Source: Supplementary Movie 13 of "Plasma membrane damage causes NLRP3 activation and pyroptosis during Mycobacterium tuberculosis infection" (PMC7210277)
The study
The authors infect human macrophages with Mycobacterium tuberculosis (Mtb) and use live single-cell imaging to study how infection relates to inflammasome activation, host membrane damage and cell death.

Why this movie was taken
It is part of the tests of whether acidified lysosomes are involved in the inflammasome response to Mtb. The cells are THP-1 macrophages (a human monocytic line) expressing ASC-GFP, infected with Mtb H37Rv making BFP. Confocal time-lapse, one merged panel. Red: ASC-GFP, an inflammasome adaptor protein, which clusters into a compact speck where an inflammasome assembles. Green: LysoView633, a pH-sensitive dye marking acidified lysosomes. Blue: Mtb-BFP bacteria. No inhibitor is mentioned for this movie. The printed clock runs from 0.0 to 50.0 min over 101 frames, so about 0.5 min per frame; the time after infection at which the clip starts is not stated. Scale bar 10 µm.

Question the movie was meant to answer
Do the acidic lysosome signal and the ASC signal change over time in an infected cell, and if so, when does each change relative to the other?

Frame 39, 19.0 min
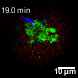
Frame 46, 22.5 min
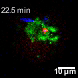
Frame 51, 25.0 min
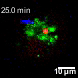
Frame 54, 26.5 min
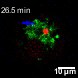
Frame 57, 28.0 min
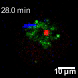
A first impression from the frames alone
A large lysosome stretches toward the future speck site as ASC nucleates, and is then the first to lose acidity. Seen: this LysoView body is rounded at 18.5 min, lengthens at 19.0-20.0 min, and at 21.0 min is drawn out with its inner tip almost touching the first tiny ASC focus. It rounds up beside the grown speck at 24.0-25.0 min, then breaks into dim remnants by 26.5 min, while clusters farther away are still fairly bright. The notes record early loss beside the speck but not the elongation or contact with the nucleation point. Inference: the lysosome may be pulled along microtubules toward the organising centre, may offer a local membrane platform or a small leak for sensor activation, or may be damaged first because caspase-1 and gasdermin D activity is highest near the speck. Two neighbouring bodies aligning by chance in one plane is the main alternative.

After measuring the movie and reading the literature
A bright lysosome beside the inflammasome fades early
In the one infected macrophage filmed, a bright acidic compartment already lay about 1-3 µm from where the inflammasome speck formed, lengthened by roughly half a micrometre at most, and abruptly lost its signal about four minutes later, second of eight acidic bodies followed.

The finding says that a large acidic body beside the site of ASC assembly stretches toward it as ASC nucleates and is then the first to lose acidity. It rests on one cell; no other movie combines a lysosome dye with ASC, and no z-stack, membrane marker or perturbation exists here, so any mechanism is untested.

ASC first rises above noise at frame 43, 21.0 min. The body's edge is then 1.6-2.9 µm away, depending on threshold. It had held nearly the same place in the lysosome mass since the clip began. Such closeness is not remarkable: 10-13% of random sites in the mass are as close to this body, and 43-46% as close to some bright body at the two higher thresholds. At the lowest threshold bright signal almost abuts the focus, which counts the other way unless it is green at the focus itself.

The stretch is small and depends on the measure. In a fixed aperture the aspect ratio rises from 1.65 to 1.95 in frames 38-43, more than any six-frame block in frames 1-36 (maximum 1.76). Calibrated on synthetic rods, that is about one pixel, 0.6 µm. With a tight outline it is 1.63 to 1.73, and frame 43 is a one-frame peak exceeded in frames 13 and 15. The inner tip advances at one threshold and not at higher ones. A real slight lengthening is possible; a pull toward the speck is not shown.

The loss is clear: 47% in two frames from frame 51, about four minutes after ASC onset, against a largest earlier fall of 8%. The rod and speck do not dim then, so the whole cell did not leave focus, though this body might have. Of eight bodies it reached half-loss second; one faint body went earlier and six later, at frames 56-64. Distance from the speck does not predict loss time (rho 0.02 and 0.23), but eight bodies give only about 60% power. Early loss of one neighbour is therefore no evidence for local caspase-1 or gasdermin D damage, and a starting leak is unsupported because the signal was steady until after nucleation.

The source shows this cell in Fig. 5d and plots 27 cells in Fig. 5e, falling after the speck; Supplementary Figs 4 and 5 add nothing on this point. PMC6294780 had already described lysosome decay before pyroptotic lysis. What remains new is the single-lysosome order of loss, in one cell. The likeliest reading is ordinary pyroptotic decay in a cell whose speck formed near a large lysosome.

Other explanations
(1) Local damage near the speck by caspase-1/gasdermin D: about 8%. For: neighbour is first of 7 brighter bodies. Against: no distance gradient (60% power only), and an abstract reports caspase-1 activity spatially distinct from the speck.
(2) Lysosome pulled toward, or acting as a platform for, the nucleation site: about 8%. For: aspect ratio 1.95 against a block maximum of 1.76 earlier; inward tip at threshold 150. Against: tight outline and thresholds 170-190 do not show it; the body did not translocate. Some of the aspect-ratio rise may be a dim neighbour entering the aperture, or the gradual turn that the bacterial rod also shows (rho 0.40, p=0.02, frames 21-52; 0.19, not significant, overall).
(3) The body moved out of plane or broke up: about 14%. For: one plane, dim remnants, no membrane marker. Against: rod and speck signals did not fall in frames 50-54, which excludes a whole-cell focus shift but not a local one.
(4) Photobleaching: rejected; steady for 50 frames, then -47% in two.
(5) Colour bleed-through: rejected as cause of the loss; green at the speck fell from 125 to 51 (frames 48-53) while red stayed high.

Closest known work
Nearest opened: PMC6294780: in mouse macrophages, LysoTracker is stable, then declines 6-9 min before Sytox entry in NLRP1b and NLRC4 pyroptosis, imaged every 3 min. Same decay; differs in trigger, and no speck-to-lysosome geometry in the passages read.
PMC7210277 (source, opened): same cell, same post-speck loss, whole-cell average.
PMC10690566 (opened): none of 48 THP-1 cells had the speck at the MTOC after 90 min nigericin; late time point and other stimulus.
PMC13226650 (opened): lysosome/endosome terms hit only references.
Abstracts only: PMC9810532 (NLRP3 on endosomes), PMC5493753 (MARK4 and MTOC), PMC8566762 (caspase-1 away from speck).
Left as new: only the order and abruptness of loss in single bodies, and one body's position and slight lengthening, in 1 cell.

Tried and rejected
Outline at threshold 130 merged the body with neighbours, so threshold 170, a fixed aperture and synthetic rods were used. Loss-time maps and two sets of eight bodies gave no distance gradient or an underpowered one. In the moving-track version some tracks may hop, so fixed positions were added; these can confuse movement with loss. The correlation of brightness with earlier half-loss (rho -0.83, n=8) is not relied on: background delays dim objects, and the faintest body went first in a check. Bleaching, focus and bleed-through checked. Movie 5 opened but not analysed.

